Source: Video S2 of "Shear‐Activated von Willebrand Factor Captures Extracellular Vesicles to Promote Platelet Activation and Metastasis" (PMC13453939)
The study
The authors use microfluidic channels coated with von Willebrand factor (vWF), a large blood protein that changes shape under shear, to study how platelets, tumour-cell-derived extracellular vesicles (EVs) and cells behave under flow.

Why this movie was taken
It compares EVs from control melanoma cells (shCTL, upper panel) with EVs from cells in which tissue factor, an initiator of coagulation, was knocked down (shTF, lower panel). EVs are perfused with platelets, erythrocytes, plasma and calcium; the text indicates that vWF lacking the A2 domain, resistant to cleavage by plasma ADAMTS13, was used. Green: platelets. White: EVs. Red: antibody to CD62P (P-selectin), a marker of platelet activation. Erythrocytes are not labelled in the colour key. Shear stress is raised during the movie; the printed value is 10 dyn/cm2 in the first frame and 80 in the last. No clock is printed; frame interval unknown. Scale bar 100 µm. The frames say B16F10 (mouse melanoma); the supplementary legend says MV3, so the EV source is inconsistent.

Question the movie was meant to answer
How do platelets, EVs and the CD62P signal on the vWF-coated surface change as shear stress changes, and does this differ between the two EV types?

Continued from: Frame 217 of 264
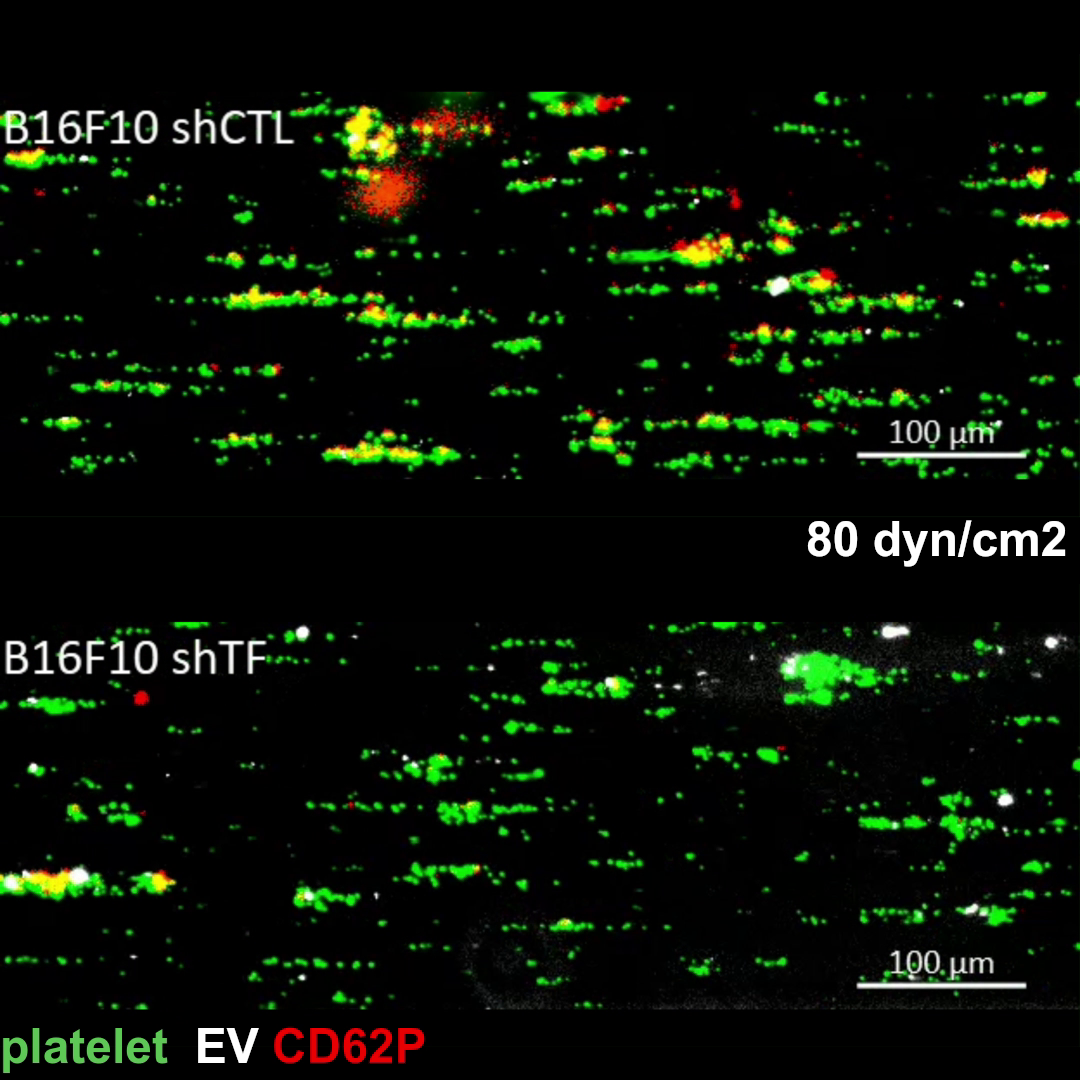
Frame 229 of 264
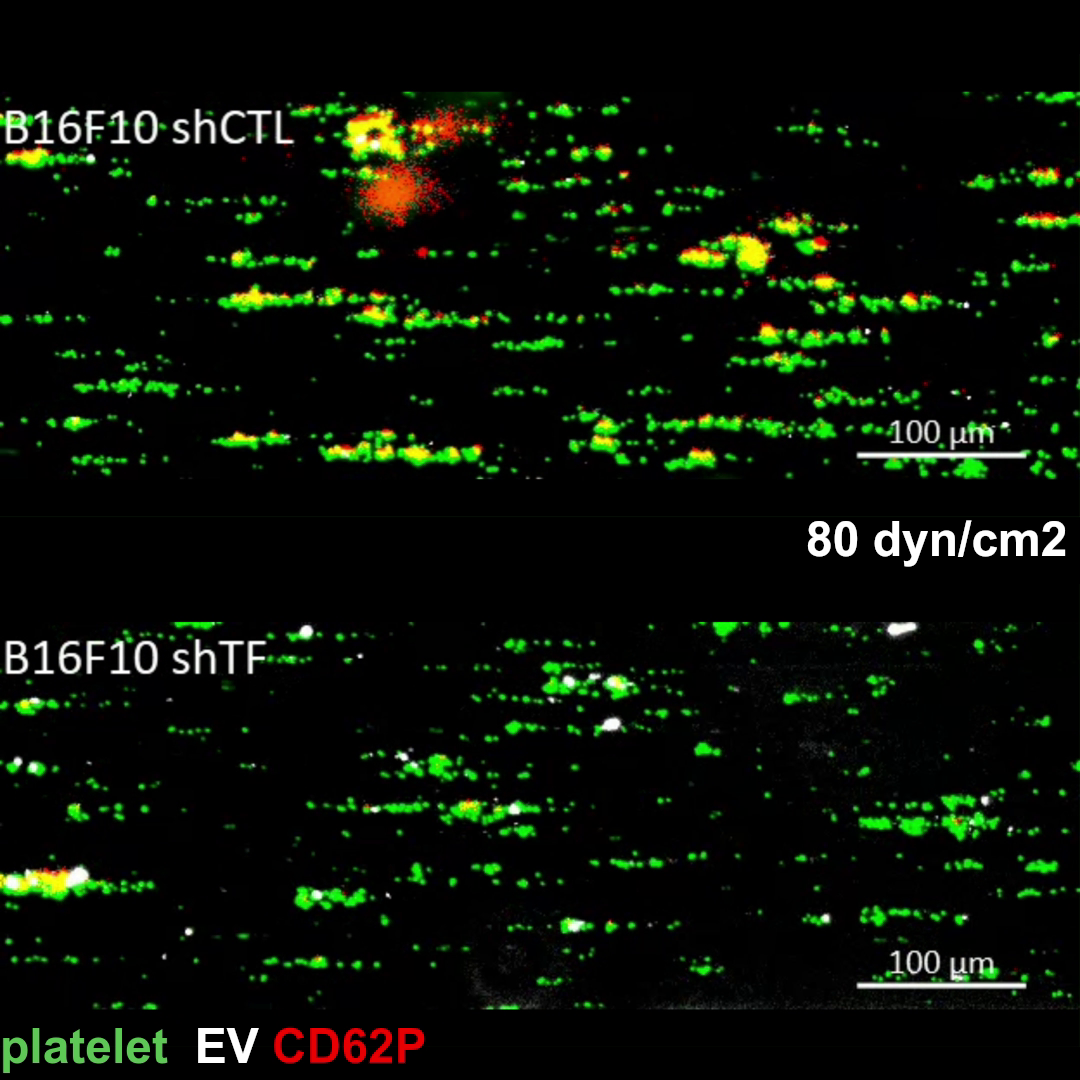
Sustained 80 dyn/cm2 pulls the largest, most exposed bodies off while compact activated clusters stay. In the shCTL channel, the large EV creeps another 13 µm or so, then goes. A row of CD62P-positive platelets that had briefly joined its neighbouring cluster also leaves, but the core stays, so only its latest, probably weakest, bonds failed. Mid-channel, the aggregate that seemed captured earlier is now compact, its platelet and CD62P signals overlapping, supporting true arrest. A cluster near the far edge gains CD62P and keeps it.

With shTF EVs, the large EV-bearing cluster that had lost its CD62P goes first, leaving only a few platelets, which fits a body already giving way; an EV appearing just upstream is soon gone too. A CD62P-positive cluster beside the inlet EVs lengthens downstream, then detaches, while the inlet group holds and carries about half of the remaining CD62P. EVs still arrive: one settles on platelets and another probably slides about 26 µm. EV capture persists here despite sparse P-selectin.

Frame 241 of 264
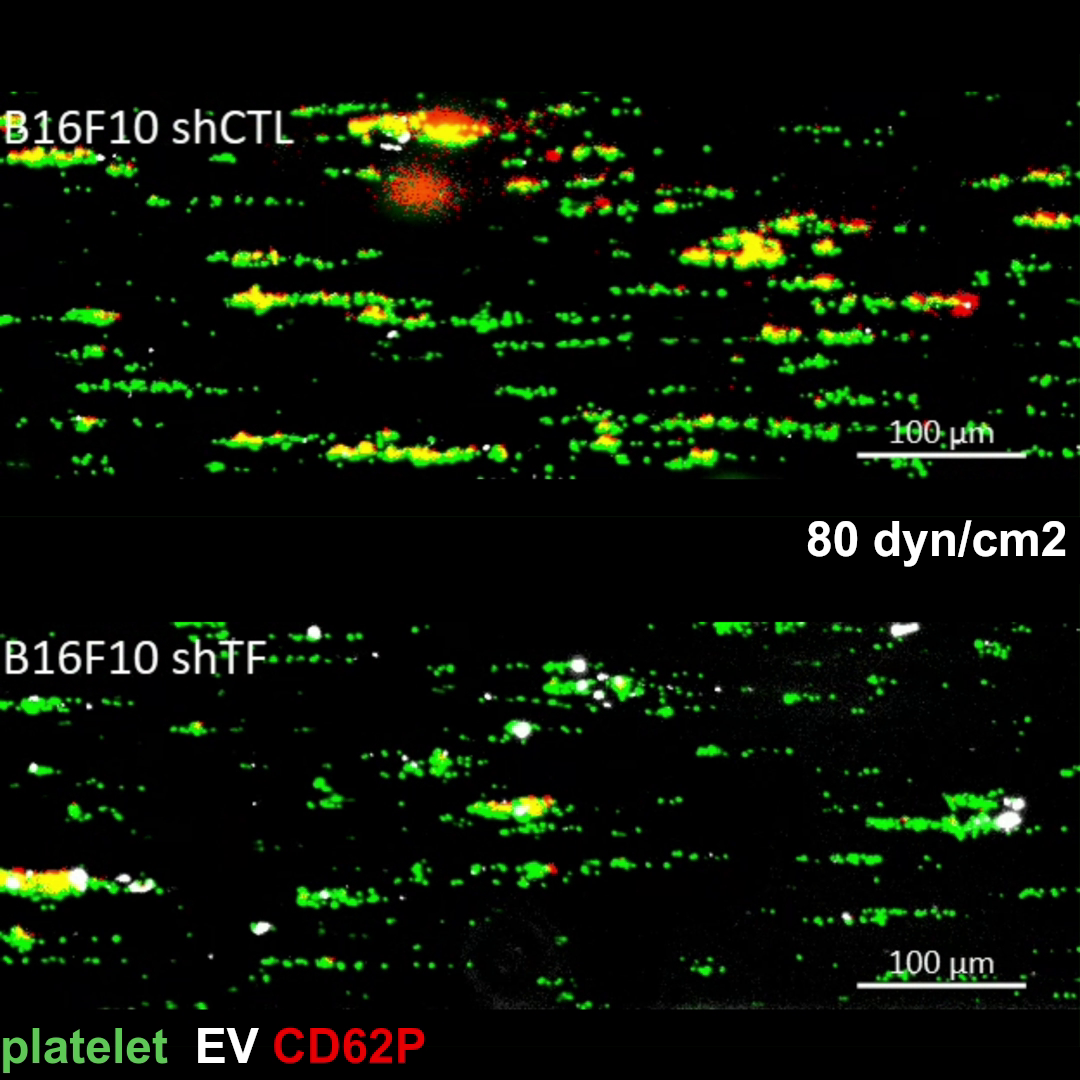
At a sustained 80 dyn/cm2, arrest still competes with detachment, and both surfaces gain activated platelets. With shCTL EVs, the compact mid-channel aggregate flattens and merges with its upstream neighbour; the joined CD62P-positive mass then holds, probably because integrin bonds share the drag. Near the outlet, CD62P lies downstream of its platelet row with an EV inside, so this aggregate may still be moving. One grainy CD62P patch slips about 16 µm and carries its diffuse platelet signal along, in line with an out-of-focus thrombus; beside it, another gives way to a sharp, elongated CD62P-positive aggregate, by settling or replacement.

With shTF EVs, CD62P enters at the inlet edge ahead of its platelets, then overlaps them in a compact cluster, consistent with arrest. A mid-channel EV-bearing cluster also gains CD62P. EV accumulation is clearer: EVs appear downstream of the persistent inlet group and clumps settle beside platelets near the outlet. One EV slips about 10 µm, then goes. Knockdown still leaves less CD62P, but prevents neither platelet activation nor EV capture.

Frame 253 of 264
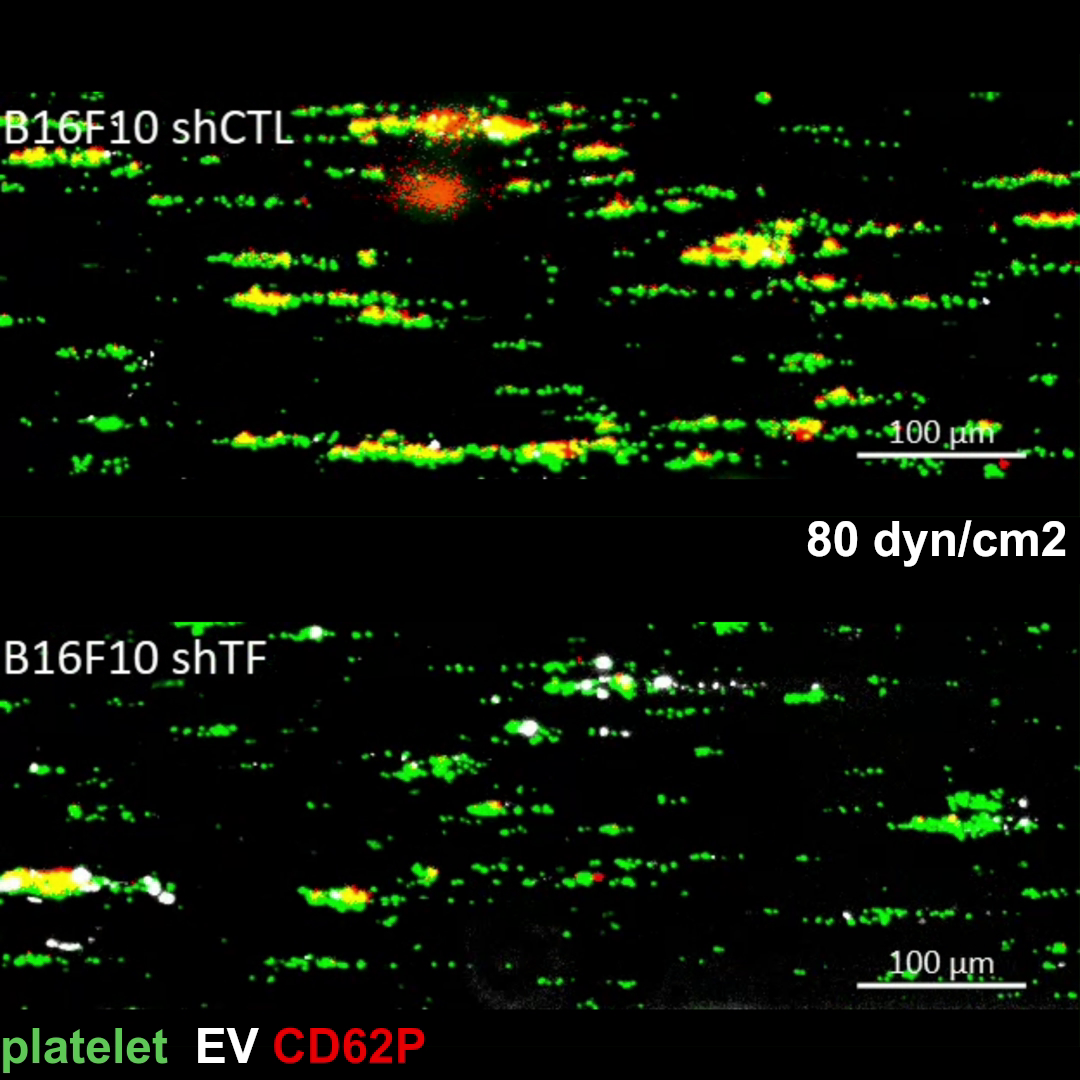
At a sustained 80 dyn/cm2, activated aggregates spread into adherent rows while thin platelet rows and many EVs are shed. With shCTL EVs, an aggregate near the lower edge arrives with CD62P ahead of its platelets, then stretches into a flow-aligned CD62P-positive row, which probably spreads drag over more bonds. The merged mid-channel mass holds and more CD62P-positive clusters appear near the outlet, but the leading portion of the EV-bearing row there goes, supporting my reading that it was still moving.

With shTF EVs, a large EV appears against a platelet cluster and slides about 13 µm, as does its neighbour. Small EVs bead out ahead in a line of roughly 50 µm with few platelets, suggesting a shared vWF strand. Elsewhere the outlet clump loses its brightest EVs while its platelets stay, so that EV gain was partly transient. One CD62P-positive cluster swells, loses visible CD62P, then shrinks to a small remnant; another gains CD62P in place. The inlet group persists.

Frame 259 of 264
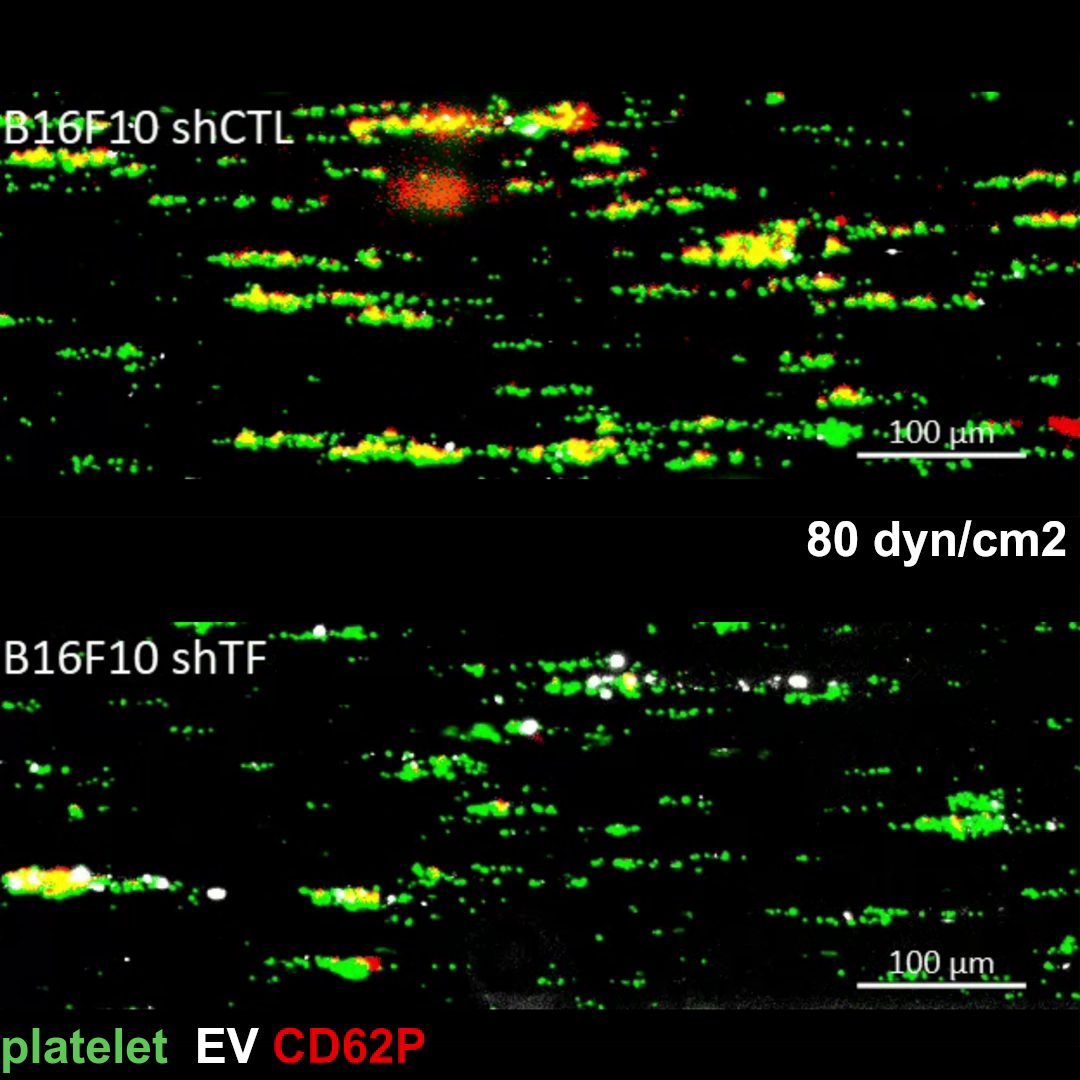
At a sustained 80 dyn/cm2, retained EVs slide rather than simply let go. With shTF EVs, the large EV that sat at the start of the beaded line is gone, and a similar one lies about 80 µm downstream at the line's far end, beside platelets. Small EVs still mark the route, so it probably travelled along a shared vWF strand, though a new arrival could look alike. One inlet-group EV slips about 30 µm ahead of its platelets while the CD62P-positive core holds. The elongated EVs beside that group vanish, and the outlet cluster loses EVs but keeps platelets.

A CD62P-positive aggregate appears near the lower shTF edge; its short CD62P offset suggests slow movement. With shCTL EVs, a platelet mass pairs with CD62P about 135 µm downstream, so a fast aggregate is probably passing. The merged mass and lower row hold, although an EV on that row creeps about 9 µm. CD62P-positive clusters remain more numerous here.

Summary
On vWF, platelets and tumour EVs undergo continual capture, sliding and release. In other work, tethered vWF stretches above about 15 dyn/cm2 and tension then raises its affinity for GPIbα (PMC5567343); αIIbβ3 firms adhesion, and tissue factor on tumour EVs can activate platelets through thrombin when plasma and calcium are present (PMC12044835). At 10 dyn/cm2 (frame 1), both surfaces held mostly single platelets or small clusters, with few CD62P-positive. By frame 37, CD62P marked more sites with shCTL EVs. At 20 (frame 73), more platelets stayed and aggregates arrived already CD62P-positive. At 40 (frames 133–157), platelets lined up along flow while large aggregates came and went. At 60 (frames 163–205), compact CD62P-positive shCTL clusters held as looser ones left, and EVs crept downstream. At 80 (frames 217–259), shCTL aggregates merged or spread into CD62P-positive rows; with shTF EVs, CD62P stayed mainly in the inlet group and a few clusters, while bright EVs kept arriving, sliding and leaving. Neither surface was cleared. The movie holds only 44 different images, with probable recording breaks at frames 67, 133 and 199 that do not match the printed shear changes, so shear at each image is approximate and rates cannot be given.

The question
Partly. Platelets changed from scattered singles to clusters and flow-aligned rows in both channels; in the study's platelet movie such rows formed on vWF but not on albumin. With shCTL EVs, platelet area grew about sevenfold to the end; with shTF EVs it grew about fourfold and levelled off from about frame 163. CD62P area per platelet area was already about twice as high with shCTL in frame 1 (0.13 against 0.06) and three times as high at frame 259 (0.48 against 0.16). EVs did not follow CD62P: EV area was larger with shTF throughout, about 130 to 1,200 µm² against 50 to 280 µm² with shCTL between frames 1 and 259, though display and dose may differ. The pattern fits TF-driven activation, but one field per condition proves no cause. Shear rose together with time and accumulated material, so its own effect cannot be isolated. EV dose, thrombin and EV source are also unsettled.

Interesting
1. EVs slide for roughly 5–30 µm without immediately releasing, and shTF EVs form a beaded line (frames 253–259). A yielding vWF strand may tether them. Sliding is fairly certain; the strand is a guess. Label vWF, block A1 and image faster, with and without platelets.

2. Platelet coverage levels off with shTF EVs but keeps rising with shCTL EVs, where earlier platelets are also better retained (frames 217–259). Activated platelets may hold neighbours through αIIbβ3, so weaker activation would lower retention more than capture. The difference is clear in this field; the cause is a guess. Track single platelets with an active-αIIbβ3 reporter, with αIIbβ3 or thrombin blocked, in replicate channels.

3. Grainy CD62P near the shCTL inlet, with diffuse platelet signal beneath it, drifted about 55 µm between frames 181 and 259. It is probably an out-of-focus thrombus creeping on a vWF network; antibody debris is less likely because platelet signal moves with it. The drift is likely if this is one object; its identity is uncertain. Use confocal z-stacks with fibrin and vWF labels and an isotype control.

